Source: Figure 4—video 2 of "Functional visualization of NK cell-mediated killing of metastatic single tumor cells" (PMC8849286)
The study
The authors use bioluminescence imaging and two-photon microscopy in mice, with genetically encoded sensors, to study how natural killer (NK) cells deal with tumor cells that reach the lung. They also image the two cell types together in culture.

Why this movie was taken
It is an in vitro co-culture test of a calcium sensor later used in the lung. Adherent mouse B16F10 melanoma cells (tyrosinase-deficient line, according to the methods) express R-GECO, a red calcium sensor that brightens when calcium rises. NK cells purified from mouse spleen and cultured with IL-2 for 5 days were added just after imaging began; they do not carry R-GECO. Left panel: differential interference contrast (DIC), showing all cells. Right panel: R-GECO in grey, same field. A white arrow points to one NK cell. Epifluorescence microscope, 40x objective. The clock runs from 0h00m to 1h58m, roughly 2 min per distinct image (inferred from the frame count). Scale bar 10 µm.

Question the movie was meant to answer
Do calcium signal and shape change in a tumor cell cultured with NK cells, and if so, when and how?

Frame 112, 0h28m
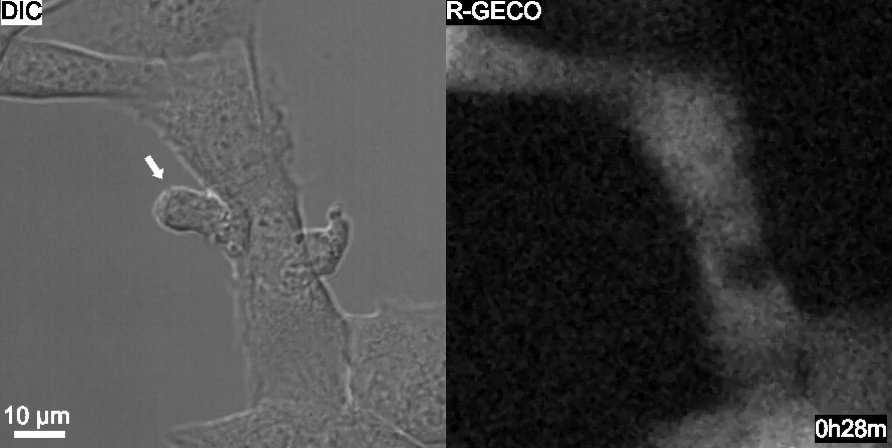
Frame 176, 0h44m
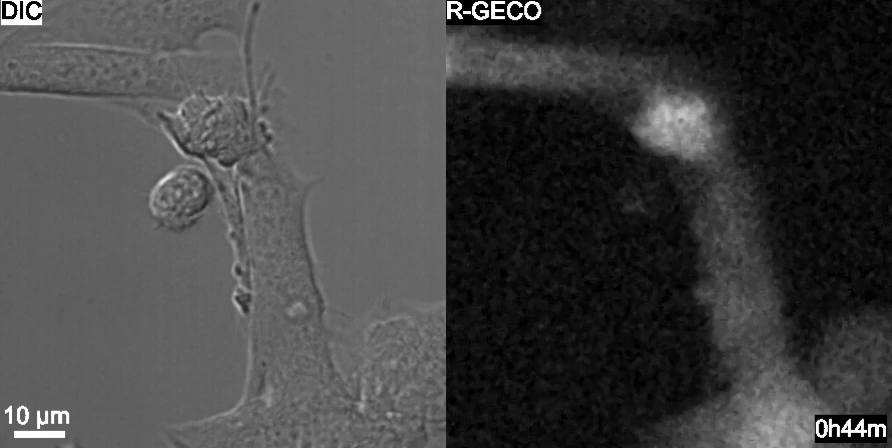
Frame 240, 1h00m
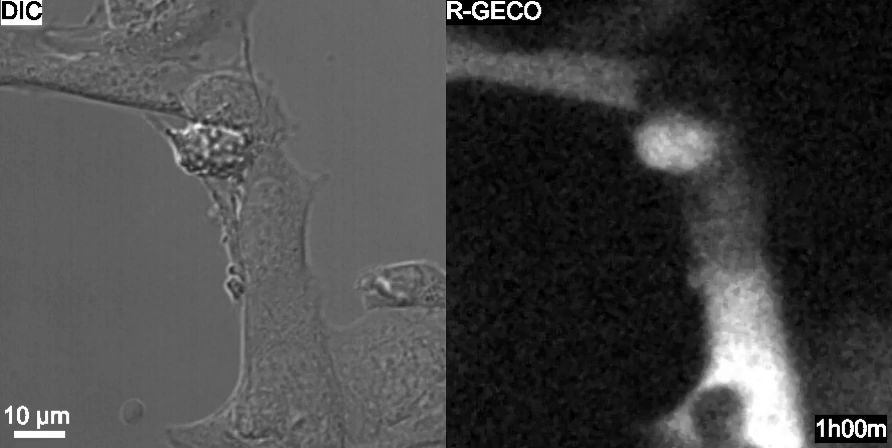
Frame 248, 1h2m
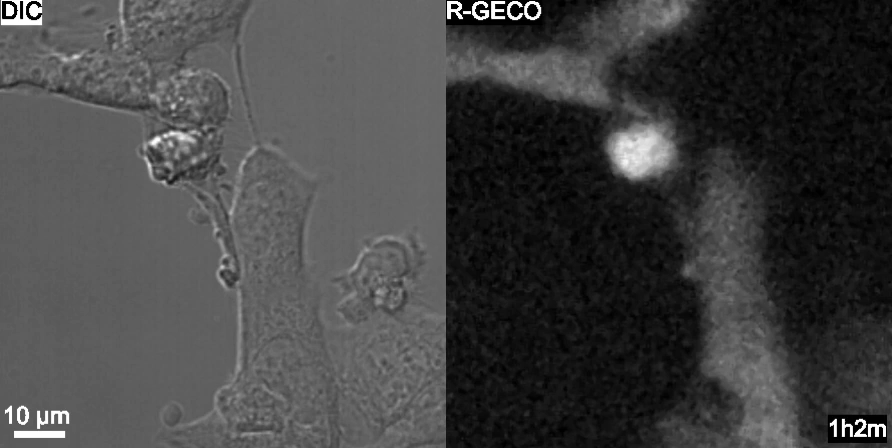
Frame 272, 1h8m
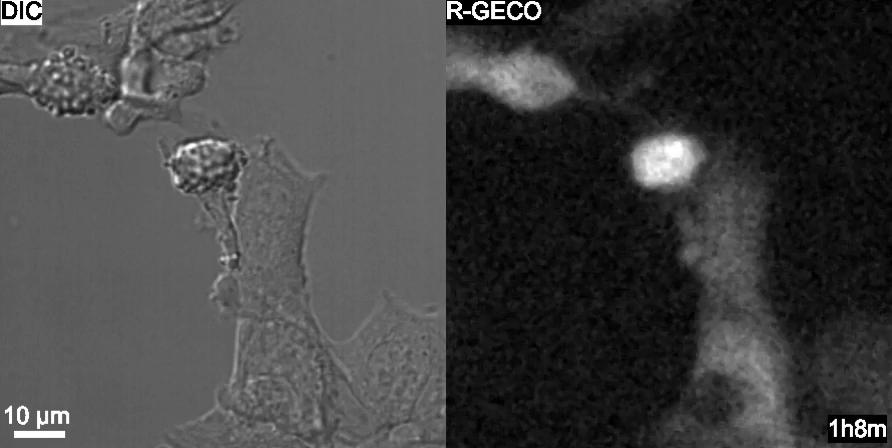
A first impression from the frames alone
NK-sized holes in tumor cytoplasm: NK cells may crawl beneath, deeply indent or temporarily enter living tumor cells. Seen: at 0h28m-0h36m a dark R-GECO patch travels with an NK body inside the strap outline. At 1h00m a round patch about 10 µm wide lies in the lowest cell, persists as that cell collapses, moves to its margin, and fills as a smooth sensor-negative body bulges out around 1h30m. A lymphocyte resting on top of a sensor-filled cell would not easily darken it in epifluorescence, so cytoplasm is probably displaced. Inference: crawling under the target, a deep pocket, or partial cell-in-cell entry (heterotypic cell-in-cell structures are known from other work). Such hidden contact would give a large contact area and make side-view contact timing unreliable. Continuity of one NK cell from 1h00m to 1h30m is not proven.

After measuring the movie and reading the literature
NK cells slip under or into tumor cells
In one movie, killer immune cells twice appeared to push much of a melanoma cell's contents aside as they passed under or deep into it, once without a large calcium alarm and once just as the alarm went off.

Whether the NK cells are under, inside or above the tumor cells cannot be settled here: there is no z-stack, membrane label or NK fluorescence. The one height test I could run, DIC sharpness, did not separate hidden from free crawling NK cells.

The movie was taken to show calcium and shape changes in a tumor cell after an NK cell touches it. The first reader noticed dark, NK-sized holes in the tumor sensor signal. Both early holes (2 of 2, one field) are there. From 28 to 40 min an NK cell enters the tumor strap from its right edge and moves about 24 µm down it; a hole goes with it. The hole's minimum is 16-27% of the surrounding signal. In the same strap without an NK cell, 540 non-independent points never fall below 62%. Without a minimum search, the value under the body is 40-57%, still lower. A second hole appears at 58 min in the lowest cell, just before its calcium surge at 60 min. It is clear by eye to 70 min, but the unsearched test does not clear the null at 64-68 min.

The later story is weak. From 76 min the hole is shallow and at 84 min is not measured; a nucleus or vacuole could explain it. A smooth body emerges at 88-92 min, but that it is the same NK cell is unproven.

A transparent NK cell on top should not darken fluorescence collected from below, so cytoplasm has probably moved aside (inference). I favour passage under the tumor cell or through an overlap between tumor cells, because the first NK cell enters and leaves at edges within 12 min. A deep pocket is a serious rival, and full entry cannot be excluded. Channel registration is uncertain by about 2-5 µm.

One of the two passages occurred without a large calcium surge, though the lower-strap signal rose from 46 to 67 in a single image at 30 min. The other coincided with a surge and later death. Part of the region crossed first belonged to the cell that surged 20 min after. Two events give no rule, and cause is untested.

The paper does not mention this; its own figure of the assay shows a side-on contact. The kind of event is known: lymphocytes crawl inside liver endothelium, displacing its cytoplasm label; B16 cells can contain human NK-line cells; NK cells inside tumor cells can kill them. What remains is a new case: mouse NK cells, B16F10 targets and a calcium sensor. The authors' NK cells carry a yellow nuclear sensor, which may locate them; confocal stacks would decide.

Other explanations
1. Deep pocket or indentation from above or the side, about 25%. For: bodies straddle the cell edge at 62-70 min; bodies at 70 and 78 min are refractile, rms 21-22. Against: it would have to displace most of the cytoplasm column.
2. Transient true cell-in-cell entry, about 10%. For: brighter signal on all rays at 30-36 min; B16 can take in human NK-line cells. Against: entry and exit at open edges within 12 min, no vacuole seen; a rim in projection does not show enclosure.
3. Tumor cells retracting so that an NK cell fills a gap, about 8%; likely a component at 38-40 min.
4. Tumor nucleus or vacuole, or noise or display artefact, about 2% for 28-40 min: the hole moves about 24 µm with a granular body and no similar hole occurs in quiet frames. For the late patch at 76-86 min a nucleus or vacuole is about 35%. The surge frame is saturated around the hole, so its ratio is approximate.

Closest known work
Nearest: PMC5321563 (opened by passages): lymphocytes crawl inside liver endothelial cells and from cell to cell, displacing the endothelial cytoplasm label; confocal, xz and electron microscopy. Same: a travelling hole in a cytoplasm label, junctional passage. Differs: endothelium, no calcium in the passages read, inside position proven there and not here.
PMC3610684 (opened by passages): B16 cells contain NK92MI and other human immune cells after 4 h in fixed cytospins; states that NK emperipolesis was described decades earlier as a step in killing. Differs: human NK line, no transit in B16.
PMC9016064 (opened in part): NK92MI cells inside liver tumor cells kill them (>60% against about 8% from outside, 24 h). Differs: human cells, lasting internalisation; no match for calcium.
PMC3824662 (opened by passages): internalised killer cells die, or kill the host if the vacuole is incomplete; internalised cells may be released intact.
PMC5810271 (abstract only): subendothelial crawling of T cells.
PMC13564093 (opened, no match for beneath or emperipolesis).
Pseudoemperipolesis beneath stromal cells is recalled from memory only; searches 24, 25 and 32 gave no paper that tests it.
Left as new: two examples of mouse NK cells passing through the outline of B16F10 cells with a calcium sensor in the target. I found no paper showing this in 10 searches of open papers.

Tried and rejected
Same NK cell from 60 to 90 min: rejected as unproven (depth overlaps the null from 76 min, no hole measured at 84 min, body at the margin at 78 min). Exact overlap of hole and body: registration estimates disagree; the deficit centroids in a check were measured in a window centred near the body, so their small offsets are not independent proof. DIC sharpness as a height gauge: failed, ranges overlap. Transit 2 by the unsearched shifted test: does not clear the null at 64-68 and 72 min. A rule linking hole and surge: 1 of 2 clear events, 2-min sampling. 'No calcium at all' in transit 1: narrowed because of the 46 to 67 rise at 30 min. One host cell for transit 1: narrowed to the strap, because cell borders overlap.

